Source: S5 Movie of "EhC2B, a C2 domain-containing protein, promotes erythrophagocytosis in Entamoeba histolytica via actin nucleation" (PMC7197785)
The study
The authors characterise EhC2B, found while searching for binding partners of the small GTPase EhRab21. They test its binding to calcium, lipids and actin, and examine where it sits in living amoebae and whether it matters for the uptake of other cells.

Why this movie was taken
It is one of two FRAP (fluorescence recovery after photobleaching) movies. A live trophozoite stably overexpressing GFP-tagged full-length EhC2B (green; label GFPEhC2B) is shown in a single panel, apparently overlaid on a grey transmitted-light image. According to the text, a region with a phagocytic cup, about 5 µm across, was bleached for 500 ms and then imaged at about 4 frames/s on an inverted confocal microscope (60x objective). A nearby unbleached region of the same cell served as control. The cargo, the position of the bleached spot and the bleaching frame are not given for this file; no clock is visible. Scale bar 5 µm.

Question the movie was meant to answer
How does GFP-EhC2B fluorescence in the bleached region behave over time, compared with the rest of the cell?

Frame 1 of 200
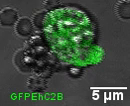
The cell is an *Entamoeba histolytica* trophozoite, an amoeba that crawls and feeds by pushing out actin-driven, organelle-poor pseudopods. When it binds prey, the membrane at the contact folds into a cup that actin extends and closes into a phagosome. C2 domains in other proteins often dock on acidic membrane lipids when calcium rises, so EhC2B, found through EhRab21, could link membrane to actin at such a cup. Bleaching will test its turnover: freely diffusing or exchanging molecules would refill the spot, whereas stably bound ones would leave it dark.

At the start, GFP-EhC2B fills much of the cell body, mottled by darker patches that are probably vacuoles and granules excluding it. The blunt lobe bulging from one side is about 1.8 times brighter than the far half of the body, and the adjoining margin is bright too. That may mean enrichment in a pseudopod or early cup, or simply cytoplasm free of vesicles. Round, unlabelled bodies, possibly red blood cells, lie nearby, and a granular, unlabelled mass abuts the opposite flank. By the scale bar these bodies are only about 2.3 µm wide, half the size of red cells in this study's companion movie, and the amoeba is only about 8 µm long. Either they are something else or the bar is set about twofold too long, so lengths here hold only by the bar. A small refractile body touches the margin near the lobe, but no cup is clearly closing around it. I see no sharply bounded dark spot, so the cell is probably still unbleached.

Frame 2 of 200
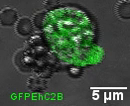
The trophozoite has not visibly changed over this interval, about a quarter of a second at the stated rate. GFP-EhC2B remains strongest in the blunt lobe and along the adjoining margin, and no part of the cell has lost signal abruptly, so bleaching has probably not happened yet. The lobe has not clearly advanced, and no cup has formed around the refractile body at the margin.

Inside the cell body, the fine mottling differs slightly while the larger vacuole-like patches and refractile granules stay in place. Small vesicles jostling in the cytoplasm could do this, but so could noise between scans, so I would not read it as EhC2B moving. The lobe's enrichment persisting across two scans argues against random flicker. It still does not separate EhC2B bound to membrane or actin from soluble protein filling organelle-poor cytoplasm.

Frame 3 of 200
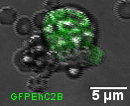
The bleach has now been delivered: the trophozoite has abruptly lost nearly all GFP-EhC2B signal from the cytoplasm and margin between the lobe and the granular neighbour, beside the refractile body. The cell's outline and internal granules remain in transmitted light, so GFP was photobleached rather than that part of the cell withdrawing. The zone that lost over half its signal is roughly 4 µm across by the bar, near the stated 5 µm. The loss tapers into the cell body: cytoplasm next to the spot keeps roughly half to three-quarters of its signal, and the far half close to 90%. The imaged section as a whole has lost almost 40% of its label, a large share of the cell's pool. The authors presumably regarded this margin as the cup, though I still see none closing around the refractile body.

The lobe has lost about two-thirds of its signal but has not gone dark. It may have caught the edge of the beam, or mobile EhC2B may have exchanged with the bleached zone during the 500 ms pulse, which would also explain the graded loss toward the body. Diffusion of a soluble protein over a few micrometres in that time is plausible, so the lobe is a poor unbleached control. This first dark frame is the baseline; it does not yet show recovery.

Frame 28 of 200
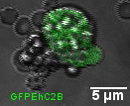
Mobile GFP-EhC2B is refilling the bleached zone: within about six seconds at the stated rate its signal climbs from 7% to nearly half of the starting level. Recovery is already visible beside the lobe after about a second. It then extends along the margin, past the refractile body, within roughly three to four seconds, and changes more slowly after that. The far half of the cell body dims over the same period, from about 87% to 75% of its start, while the label summed over the whole section stays level. Fading with imaging is therefore small, and the body is supplying the protein. The lobe brightens by about 40% rather than emptying, so it too is being refilled.

The part nearest the granular neighbour stays dimmer in absolute terms, but it was dim before the bleach and is no further behind its own starting level than the smooth margin. Vesicles excluding the protein explain that better than slow exchange, and a small dark patch within the refilled zone is probably a vacuole. Membrane or actin binding with rapid exchange would still fit the refilling. Recovery over seconds seems slow for a free protein over this distance, so crowding, transient binding or depletion of the supply may retard it. The trophozoite keeps nearly the same outline, and no cup closes around the refractile body, so cup growth does not explain the returning signal.

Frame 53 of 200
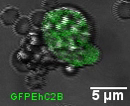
GFP-EhC2B is still exchanging, though more slowly: over about six more seconds the bleached zone rises from nearly half to 60% of its starting signal. The section as a whole now holds only about 62% of its original label, so the zone is close to the level that complete mixing of what is left would give. That leaves little room there for a large immobile fraction. The lobe has become the brighter part again, about 1.3 times the far body against 0.7 just after the bleach. It has not regained its original 1.8-fold excess, so some EhC2B there may exchange slowly, or the lobe may have changed shape in the section. The strip nearest the granular neighbour remains dim and mottled, but relative to its own start it has recovered at least as well as the margin, so excluding vesicles remain the likelier reason.

The cytoplasm is still moving, as granules beside the bleached zone shift and lose contrast while those farther away largely hold position. A tiny bright punctum of GFP-EhC2B appears near the base of the lobe in the last second, perhaps a vesicle or a cluster of protein. The lobe, refractile body and granular neighbour shift the same way by roughly half a micrometre. That suggests they are attached or carried by slight drift, rather than the lobe advancing. No cup closes around the refractile body.

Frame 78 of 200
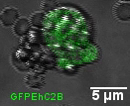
The trophozoite has pushed out a second protrusion, a small rounded bulge beside the refractile body on the side facing the granular neighbour. The margin there is nearly smooth at first; then, in little over a second, the bulge appears at about full size, roughly a micrometre across, and mostly holds its shape for the next two seconds. That abrupt swelling and stall suggest a bleb, in which pressure drives cytoplasm under membrane detached from the cortex. *E. histolytica* is known to make blebs (PMC6117912), but fast actin-driven extension is not excluded.

Just before the bulge, exchange of GFP-EhC2B reaches a plateau, with the bleached zone levelling at about 65% of its starting signal while the far body sits near 70%. GFP-EhC2B then fills the bulge brightly and evenly, while the cytoplasm behind it stays dimmer and mottled. Inflowing organelle-poor cytoplasm could explain this, as could recruitment to a forming cup, since the bulge now flanks the refractile body; I see no closure around it. Because the bulge lies at the bleached margin, its signal partly reflects cytoplasmic flow and shape change, so it should not be counted as simple molecular exchange. The lobe has drawn back slightly, and the bright punctum near its base persists.

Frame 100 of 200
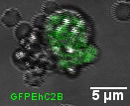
GFP-EhC2B in the bleached zone has stopped visibly recovering: over about five seconds its signal stays within a few per cent, and the cytoplasm behind the small bulge does not brighten. The bulge itself dims, most clearly in the last second or so, and stands out less by the end. That weakens the case for lasting recruitment to a cup there and fits mobile protein mixing through a bleb-like bulge. Still, the bulge has not clearly retracted, and nothing closes around the refractile body. The lobe stays bright and barely changes shape.

Deeper in the cell, a dark gap opens between two refractile granules and persists, probably a vacuole excluding EhC2B as it moves into the imaged plane.

In the last second, the labelled area pulls in from the margin opposite the bleached zone and several neighbouring bodies shift too. The section loses over a tenth of its total label as it does so, more than squeezing within the plane could remove. The trophozoite may be rolling or lifting part of itself out of the section, but a small focus change would look the same, so late brightness differences, including the bulge's, are weak evidence of exchange.

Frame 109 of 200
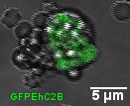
The trophozoite is rearranging its cytoplasm, with clear, GFP-EhC2B-rich material collecting at opposite ends of the cell. At the margin opposite the bleached zone, the signal first draws back. A small, even patch then fills in under the edge within about half a second and broadens over the next second. Refractile granules meanwhile shift roughly half a micrometre toward the bleached side, and the labelled area retreats from the flank facing the neighbouring cells. The label in the section bottoms out about a fifth below its level before the retreat, then partly returns. Part of the cell has therefore left the imaged plane and come back, so rolling or heaving is likely; cortical contraction may drive it and push fluid past the granules. Isolated round bodies farther away keep their position and sharpness, making the focus change I suggested earlier less likely.

The bulge and lobe also look broader and more even, joined by a nearly continuous labelled margin. Because the patch forms far from the refractile body, bright EhC2B does not require a cup there; organelle-poor cytoplasm may suffice, though cortical binding remains possible. The bleached margin's brightening now partly reflects bulk flow, so it is not a clean measure of exchange.

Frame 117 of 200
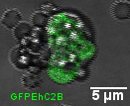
The trophozoite has blebbed again, this time on a larger scale: the small bulge at the bleached margin gives way to a broad, rounded protrusion. The margin is nearly still for about the first second. A faint outline then appears just beyond the labelled cytoplasm, and by the next frame GFP-EhC2B fills the new space, advancing about a micrometre in roughly a quarter of a second. Membrane detaching from the cortex, with pressurised cytoplasm rushing in behind, fits this sequence and speed better than steady actin assembly.

Growth then slows as the bleb widens to about 4 µm. Granules follow toward its base while the lobe narrows and draws back slightly, so the cell is probably redistributing its fluid. A dark body, likely a vacuole, ends up beside them. EhC2B fills the bleb evenly without a bright rim, favouring bulk inflow over membrane recruitment. The refractile body is pushed aside by about a micrometre and lies between bleb and lobe, not enclosed. Signal here no longer measures FRAP exchange.

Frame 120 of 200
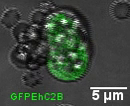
The trophozoite is rounding up: in about three-quarters of a second the lobe withdraws by roughly a micrometre, and the bleb spreads sideways to meet it. GFP-EhC2B-containing cytoplasm fills the cleft between them, leaving one smooth, nearly oval margin. Fluid squeezed from the lobe probably feeds this flow, helped by cortical tension, though rolling through the optical section could contribute. The dark vacuole-like body also fades, probably by leaving the plane or being overrun by labelled cytoplasm.

The refractile body moves inward by about a micrometre. Label first overlaps it, then continuous cytoplasm lies outside it. This looks like engulfment, but no advancing cup arms or EhC2B-rich rim appear, and the change seems too fast for ordinary actin-driven cup closure. Cytoplasm may have passed over or under it. My earlier treatment of it as external is now doubtful: the dark cell border already curved around it, so it may be a granule in a poorly labelled or out-of-plane part of the amoeba.

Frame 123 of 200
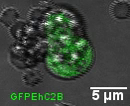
The trophozoite is polarising rather than rounding up: its merged bleb and lobe spread into one broad, clear front while a waist forms behind it. The flank on the former lobe side advances by about 0.7 µm, mostly within two scans, while the tip draws back by about half a micrometre and the waist narrows by roughly the same, taking labelled cytoplasm and cell border with it. The labelled area stays nearly constant, so the cell is redirecting its fluid sideways rather than enlarging. Cortical contraction at the waist probably squeezes fluid forward, although rolling could add to the shape change. The oval form I noted last was therefore only a passing stage.

GFP-EhC2B first lines the advancing flank as a crescent separated from the granules by a dark arc, possibly a remnant of old cortex or a displaced vacuole. The arc breaks up within about a quarter to half a second, and the front becomes more evenly filled. This favours mobile protein carried by flow over a lasting membrane coat. The refractile body moves deeper, toward another granule, without a labelled ring, which supports its being internal rather than newly engulfed prey.

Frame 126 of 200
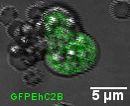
The trophozoite is redirecting its front toward the former lobe side and bending at the waist, rather than extending straight ahead. Over about three-quarters of a second, that flank advances by roughly half a micrometre while the tip of the front draws back by a similar amount. The granule-rich rear swings the other way, deepening the notch. The adjoining unlabelled bodies shift with it but distant ones do not, so they are probably attached or being pushed. Cortical tension could be redirecting fluid within a nearly constant volume; the opposed movements also fit the cell pivoting or rolling.

GFP-EhC2B fills the enlarged flank fairly evenly, and its earlier crescent is no longer distinct, further supporting flow of mobile protein over a stable coat. A granule near the waist fades, while a small dark spot, probably a vacuole, appears in the flank and persists. This suggests that contents are also crossing the imaged plane. No labelled cup forms around any nearby body.

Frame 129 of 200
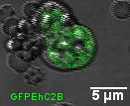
The trophozoite now shifts almost as a unit toward its granule-rich rear, rather than extending its front farther. Over about three-quarters of a second, the tip, waist and rear all move that way by roughly 0.7 µm, and the enlarged flank stops advancing. Several adjoining bodies move too, while the distant round body stays put, so stage drift is unlikely. The attached cluster may be pulling on the amoeba or being dragged by it, or the cell may be rolling.

A vacuole probably enters the imaged plane in the front. A small dark spot beside the central granule widens with each scan to about a micrometre, with a refractile granule at its edge. Rolling or cytoplasmic flow would explain this more readily than a new vacuole swelling so quickly. GFP-EhC2B is excluded from its interior, and I see no bright rim, so this frame gives no sign of enrichment on that membrane. Whether it is a phagosome is unknown.

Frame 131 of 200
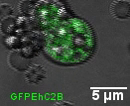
The trophozoite continues moving toward its granule-rich rear, while its interior slides at different rates. Over about half a second, the tip, waist and rear all shift by roughly 0.7 µm. The central granule travels more than twice as far, about 1.6 µm shared evenly between the two scans, whereas the vacuole in the enlarged flank lags and so drops toward the tip relative to the cell. Cytoplasmic streaming or rolling could produce this shear. Neighbouring bodies lag and the distant one stays fixed, so the amoeba is more likely dragging its cluster than being pulled by it.

The refractile granule I placed at the vacuole's edge now sits near its centre, encircled by a gap lacking GFP-EhC2B. It may therefore be vacuole contents, such as ingested material, or lie above or below it. A second dark spot, probably another vacuole, appears nearer the tip. Patchy signal borders it, but without a persistent, continuous rim I would not infer EhC2B recruitment.

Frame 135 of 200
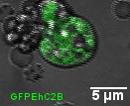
The trophozoite stops sliding toward its rear and spreads clear, GFP-EhC2B-rich cytoplasm both into that end and into its flank, so "granule-rich rear" no longer fits. The flank facing the granular neighbour starts first and bulges by about a micrometre through the interval, filling fairly evenly and leaving an indentation behind it. At the rear, little changes for half a second except that the granule starts forward. By the next scan an even patch of label has filled the space behind it, and this lengthens into a column about 2 µm wide whose end reaches the limit of the imaged field. The granule travels nearly 2 µm toward the waist as the rear narrows. Squeezing of granules forward while fluid passes back would explain this. The label in the section also rises by about a quarter, however, so labelled cytoplasm must be entering the plane too, as rolling or settling onto the glass would cause; a bleb is possible, but I see no membrane lifting ahead of the label.

Neither clear region has a persistent bright rim or closes around a body, so bulk movement of mobile EhC2B remains the simpler reading.

The refractile granule shifts to one edge of its dark vacuole, consistent with loose contents, though it could lie above or below.

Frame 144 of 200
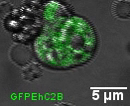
The trophozoite widens its flank beside the granular neighbour into a broad pseudopod, then lets organelles in behind the fluid. This margin advances by roughly 0.6 µm, nearly all within the first second, and then holds. The bulge starts out fairly evenly labelled; a dark, probably vacuolar patch then appears in it, and a refractile granule travels about 1 µm toward its edge. Clear cytoplasm arriving first and granular cytoplasm following fits pressure-driven flow. GFP-EhC2B becomes mottled as this happens and forms no lasting bright rim, so the earlier evenness probably reflected a lack of organelles rather than recruitment.

The labelled column at the other end loses about a tenth of its signal above a weakly labelled neck, so it may be feeding the bulge or tilting out of plane. Its tip lies at the limit of the imaged field, so whether it is shortening cannot be told. The granular neighbour draws up by about 1 µm as the bulge advances, leaving more of the adjacent round body exposed. The amoeba presses toward that body, but no cup arms surround it.

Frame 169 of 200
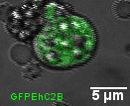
The trophozoite has settled after its burst of blebbing and streaming. For about six seconds its broad front and the flank beside the granular neighbour hold their outline, so cortical tension and internal pressure are probably near balance. The large vacuole and the refractile granules also largely keep their places once a central streak resolves, within the first second or two, into separate granules. That argues against continued rolling.

GFP-EhC2B still drains slowly from the clear column at the other end, which narrows from about 2 to 1.5 µm and dims while the neck below gains a little label. Retraction would fit, though tilt or photobleaching could contribute. A clear, even patch forms at the front, again in organelle-poor cytoplasm. The large vacuole gains no lasting bright rim, and no cup forms around the round body despite prolonged close apposition.

The granular neighbour's contents rearrange and its outline rounds while the labelled cell stays still. It may therefore be a live cell, possibly another, weakly expressing amoeba, and not merely dragged cargo.

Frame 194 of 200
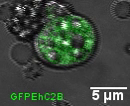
The trophozoite finishes withdrawing labelled cytoplasm from its rear column while the rest of the cell stays put. Over about six seconds, GFP-EhC2B there fades from a well-filled column to a faint remnant, with most of the loss after the first two seconds. The main body keeps much of its signal, so general photobleaching cannot explain this. Retraction through the neck fits, but the column could also be leaving the optical section, since granular texture remains in its place and the body does not clearly brighten.

The steady outline and nearly fixed large vacuole indicate that pressure and cortical tension remain balanced. Two refractile granules, one in the flank near the round body and one toward the column side, lose their overlapping label and show clearer dark surrounds. They probably lie in vacuoles shifting slightly through the imaged plane. None gains a lasting EhC2B-rich rim, and the round body stays outside without a cup, so this late period shows no phagocytic recruitment and adds little to the FRAP recovery.

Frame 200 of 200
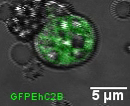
The trophozoite stays essentially unchanged over these last one and a half seconds. Its outline, large vacuole and main refractile granules hold their places, so the cell remains mechanically quiet, with pressure and cortical tension still probably balanced. GFP-EhC2B shows no sustained gain or loss: the clear front patch stays evenly labelled, the vacuole lacks a bright rim, and the faint remnant in the former rear column persists. Small changes in mottling are no larger than the flicker between scans. The neighbouring round body is still outside, with no cup around it.

The useful FRAP evidence therefore remains the early refilling within seconds, before blebbing moved cytoplasm through the bleached margin. It shows that much of the local EhC2B pool is mobile, but cannot separate free diffusion from rapid exchange on membrane or actin. Because no clear cup closed in this cell, the movie alone does not establish turnover of EhC2B at a phagocytic cup.

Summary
*Entamoeba histolytica* trophozoites move and feed by combining actin assembly, cortical contraction and pressure-driven cytoplasmic flow. EhC2B may link calcium-sensitive membrane binding to actin. Here, GFP-EhC2B starts throughout the cytoplasm, strongest in a blunt, organelle-poor lobe and the adjoining margin. The bleach, first seen in frame 3 (about 0.5 s; times assume 4 frames/s), darkens the margin beside the lobe, takes two-thirds of the lobe's signal and removes almost 40% of the label in the section. Mobile protein returns within about 1 s, spreads along the margin by 3–4 s after the bleach and levels off near 15 s. At 16–17 s (frames 67–70) a small, probably pressure-driven bulge forms at the bleached margin. From about 24 s the cell heaves; by 29–30 s (frames 117–120) a broad bleb replaces the bulge and merges with the lobe. Until about 36 s the trophozoite shifts, fills a rear column (frame 135) and lets organelles into its flank. It then settles while the column loses its label, remaining quiet to 50 s. I saw no cup close. Two calibrations are uncertain. The companion FRAP movie has the same stated rate but a clock of about 1.1 s per frame, so these times could be fourfold too short. By this movie's bar the possible red cells are half the size they have in another movie of the study, so lengths may be twofold too small.

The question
Largely answered for this region, not for a cup. The bleached region falls to 7% of its starting signal and climbs to nearly half by frame 28, 60% by frame 53 and about 65% by frame 63, with a half-time near 12 frames (3 s at the stated rate). The far body drops from 87% just after the bleach to about 70%, while the section's total label stays at 61–62%. Imaging therefore causes little fading, and unbleached protein is moving from the body into the zone. Measured against what remains, the zone recovers almost completely, so I see no sign of a large immobile fraction there. The dim strip beside the granular neighbour was dim before the bleach, so excluding vesicles explain it. The lobe is less complete: it goes from 1.8 times the far body to 0.7, then back only to about 1.4, which could mean slowly exchanging protein or a change in the lobe itself. The lobe is a poor control, movement confounds signal from frame 67, and no clear cup shows whether this is cup turnover. Free diffusion and rapid exchange on membrane or actin cannot be told apart.

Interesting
1. The trophozoite's clear zones repeatedly appear bright and even, then become mottled as organelles enter (frames 117–144). EhC2B enrichment there may largely reflect accessible cytoplasm. Fairly confident; test by co-expressing a soluble red protein and measuring the ratio, alongside lipid-binding mutants.

2. The amoeba stays nearly still for about 16 s, makes one small bulge, then blebs and streams in a burst from about 24 to 36 s before settling. The label in the section falls by a fifth and later rises above its post-bleach level, so part of this is rolling or settling through the imaged plane. Stored cortical tension may be released in bursts, or the bleaching light may have provoked it. The burst is clear, its cause is not; compare unbleached cells and mock bleaches, image cortical actin and inhibit myosin II.

3. A vacuole about a micrometre across enters view from frame 129 and shows no lasting EhC2B rim. If it is a phagosome, EhC2B may leave before or soon after closure, or never have bound it. Its identity is a guess; feed labelled red cells, mark phagosomal membrane and follow EhC2B from contact in three dimensions.

